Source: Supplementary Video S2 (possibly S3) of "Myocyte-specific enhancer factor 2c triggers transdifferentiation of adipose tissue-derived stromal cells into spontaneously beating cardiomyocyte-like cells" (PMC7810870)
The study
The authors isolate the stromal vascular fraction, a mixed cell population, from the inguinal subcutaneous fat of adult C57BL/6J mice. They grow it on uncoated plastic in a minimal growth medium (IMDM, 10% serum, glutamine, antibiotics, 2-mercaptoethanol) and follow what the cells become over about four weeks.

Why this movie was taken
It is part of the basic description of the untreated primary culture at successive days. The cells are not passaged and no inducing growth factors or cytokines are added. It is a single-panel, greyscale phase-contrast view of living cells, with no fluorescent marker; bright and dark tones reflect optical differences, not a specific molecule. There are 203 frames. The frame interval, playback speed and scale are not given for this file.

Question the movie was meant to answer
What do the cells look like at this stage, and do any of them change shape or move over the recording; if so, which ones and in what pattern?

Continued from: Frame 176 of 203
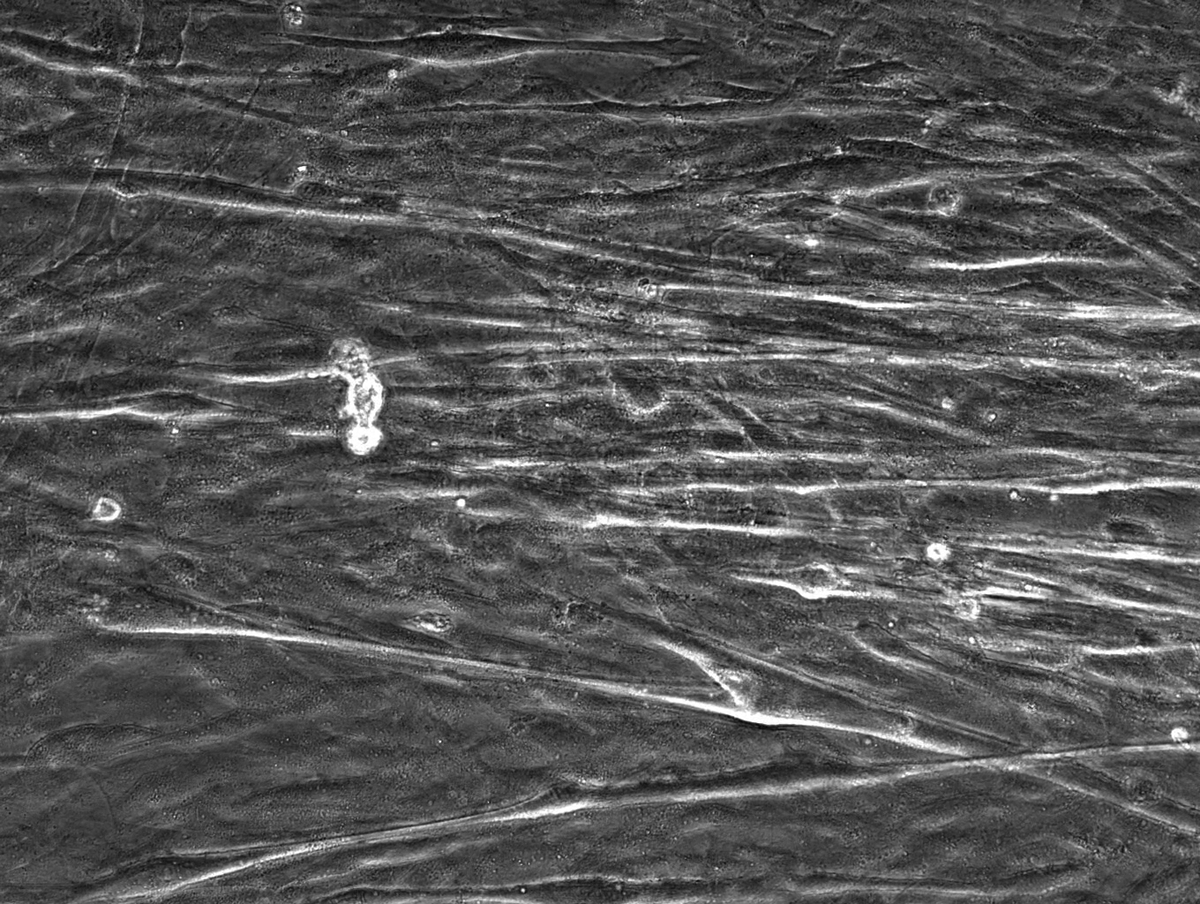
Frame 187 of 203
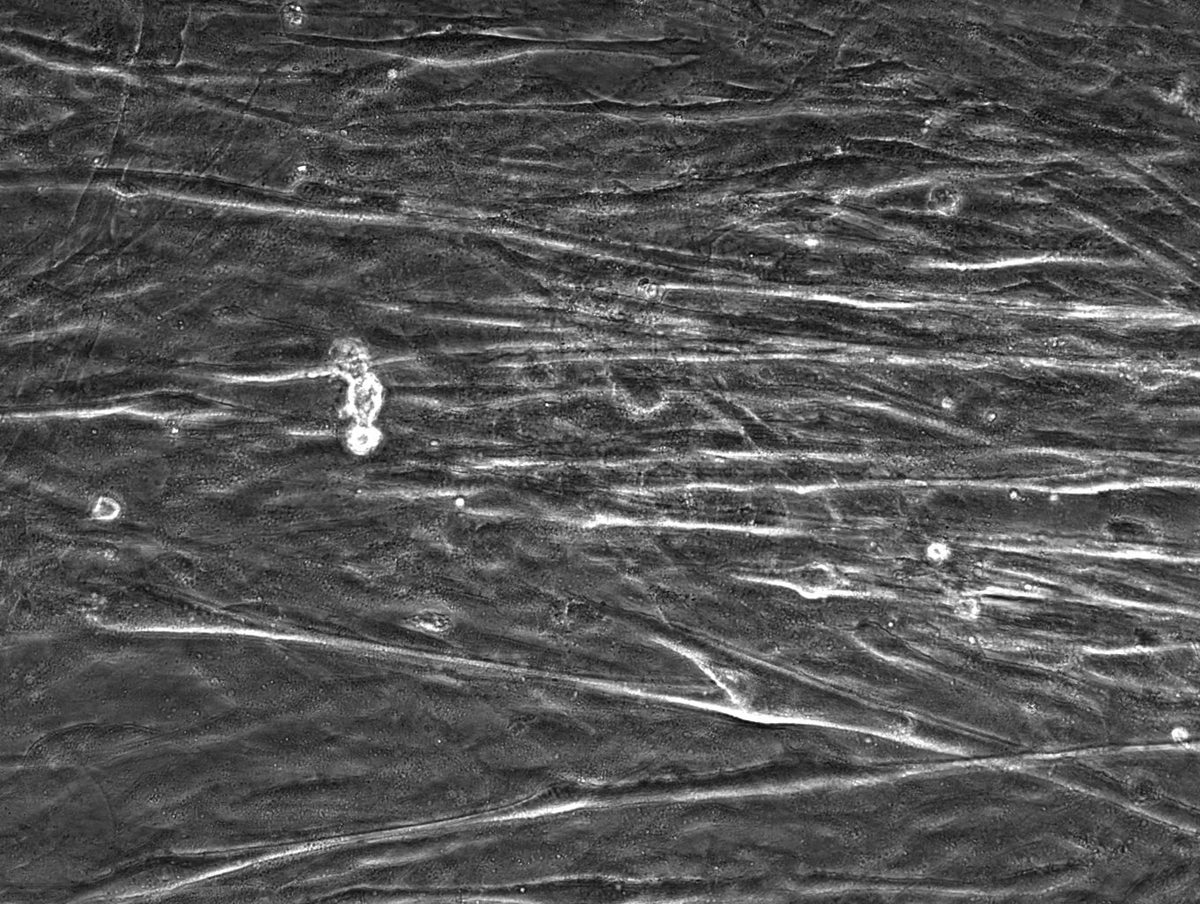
The folding cell shortens at about frames 182 and 185, each time by little more than half its usual movement, and is relaxed at 187. The slanting cells beside it are still at rest, now for about 30 frames. The oblique cells beat near 177, 180, 182 and 186, faster and with less movement than early in the recording. The forked cells jerk inward near 179 and 184 and are drawn far apart by 187, and the cells around the bright rounded cell keep up a beat about every 3 frames.

Smaller beats when they follow closely are expected of contractile cells that have not refilled their calcium stores or regained full length, though neither is visible here. The folding cell has not entered a long pause, and its weaker beats do not show fading, since single beats have varied in strength throughout. Only the slanting cells have truly stopped.

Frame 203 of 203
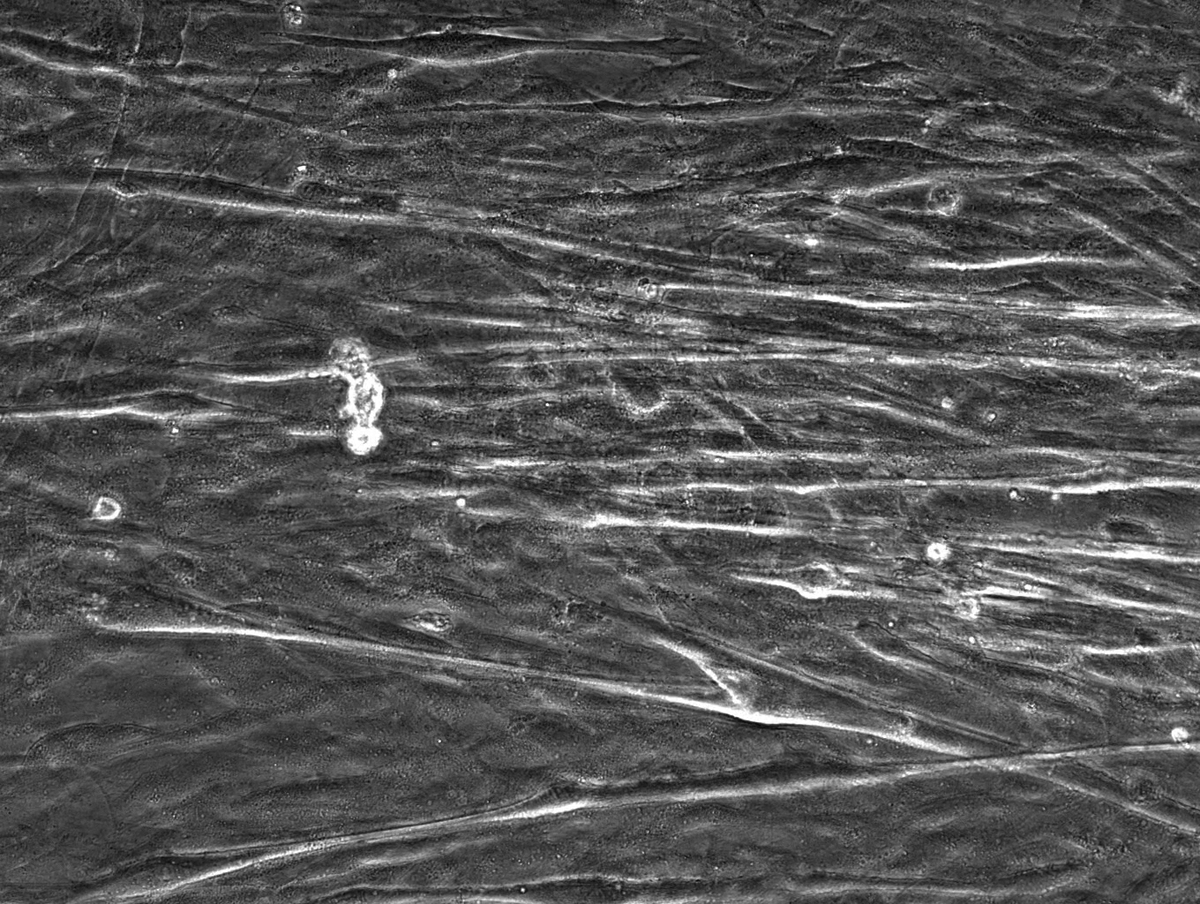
The folding cell beats at full strength again, near frames 190, 195 and 203, and ends the movie shortened, with its edge raised and the refractile bodies along its line drawn toward it. The forked cells snap together at 188 after a long slide and beat on near 191, 196 and 200. The oblique cells contract near 188, 194, 197 and 200, and the cells around the bright rounded cell about every 4 frames. The slanting cells beside the folding cell never resume, and have now been at rest for more than 45 frames.

Over the whole movie this is a beating culture: at least five groups of long cells shorten and recover again and again, each mostly at its own pace, and they tug on much of the sheet between them. The rounded chain and bright rounded cell ride along and need not contract themselves. Repeated quick shortening fits muscle-like cells with calcium-driven actomyosin, but the kind of muscle, the real beat rate and any electrical link remain open.

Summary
This untreated fat-derived culture is a dense sheet in which at least five groups of long cells beat repeatedly and mostly on separate schedules. The forked process and the cells it crosses draw together about every 4 frames (46 beats), moving by up to a third of the process's own width. The oblique cells farthest from the fork beat about as often (47), and the process leading to the rounded chain moves with them. The cells around the bright rounded cell shorten about 55 times. The folding cell of the aligned group shortens about 36 times, every 4 to 9 frames, raising its edge and pulling refractile bodies toward the fold. The slanting cells beside it beat 21 times, about every 7 frames, and then stop at about frame 157. Shortening takes one or two frame steps; recovery is slower in the forked, oblique and slanting cells and about as quick in the folding cell. This fits muscle-like cells driven by calcium-activated actomyosin and restored by elastic recoil. Calcium is not visible here, but a calcium recording of another field from this study shows elongated cells and round cells with repeated calcium rises at different times. Frame numbers are the only clock, so real rates are unknown, and anything faster than about 2 frames would be missed.

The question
The movie answers it. The cells form a confluent sheet of flat, granular cells with long, mostly parallel, sometimes crossing or forked slender cells, and a few rounded cells. Many shorten and recover without crawling. Movement above the level of the still areas reaches about three quarters of the field, some of it passive drag, while the sheet beyond the oblique cells on the chain's side stays still. Compare frames 106 and 107 for the forked cells, 10 and 11 for the oblique cells, and 121 to 125 for the folding cell. The pattern is several local rhythms with pauses, not one wave. Cell type is not established.

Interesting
First, the slanting cells stop after beats of ordinary strength and then rest slightly longer than before, while their neighbours beat on to frame 203. This looks like a failure of activation and not damage or fatigue. I am sure of the arrest and unsure of its cause; calcium imaging with local electrical stimulation would show whether the cells can still respond.

Second, the oblique cells sometimes miss beats (about frames 4 to 10, 67 to 77, 91 to 94 and 143 to 146). They lengthen steadily and then snap short, and the distant process near the chain does exactly the same. This suggests that beats normally sustain part of their tension, and that the two places are one mechanical path, probably a chain of joined cells. Confidence is high for the shared timing and low for how it is carried; cutting the path or blocking gap junctions would separate force from excitation.

Third, 35 of 36 beats of the folding cell, and all 21 of the slanting cells, fall within one frame of a beat around the bright rounded cell, against about 79% expected by chance. The slower groups may follow some beats of a faster one and skip the rest. Confidence is low, because the beats are close together and one group may drag another; faster imaging with calcium and a gap-junction blocker would test it.

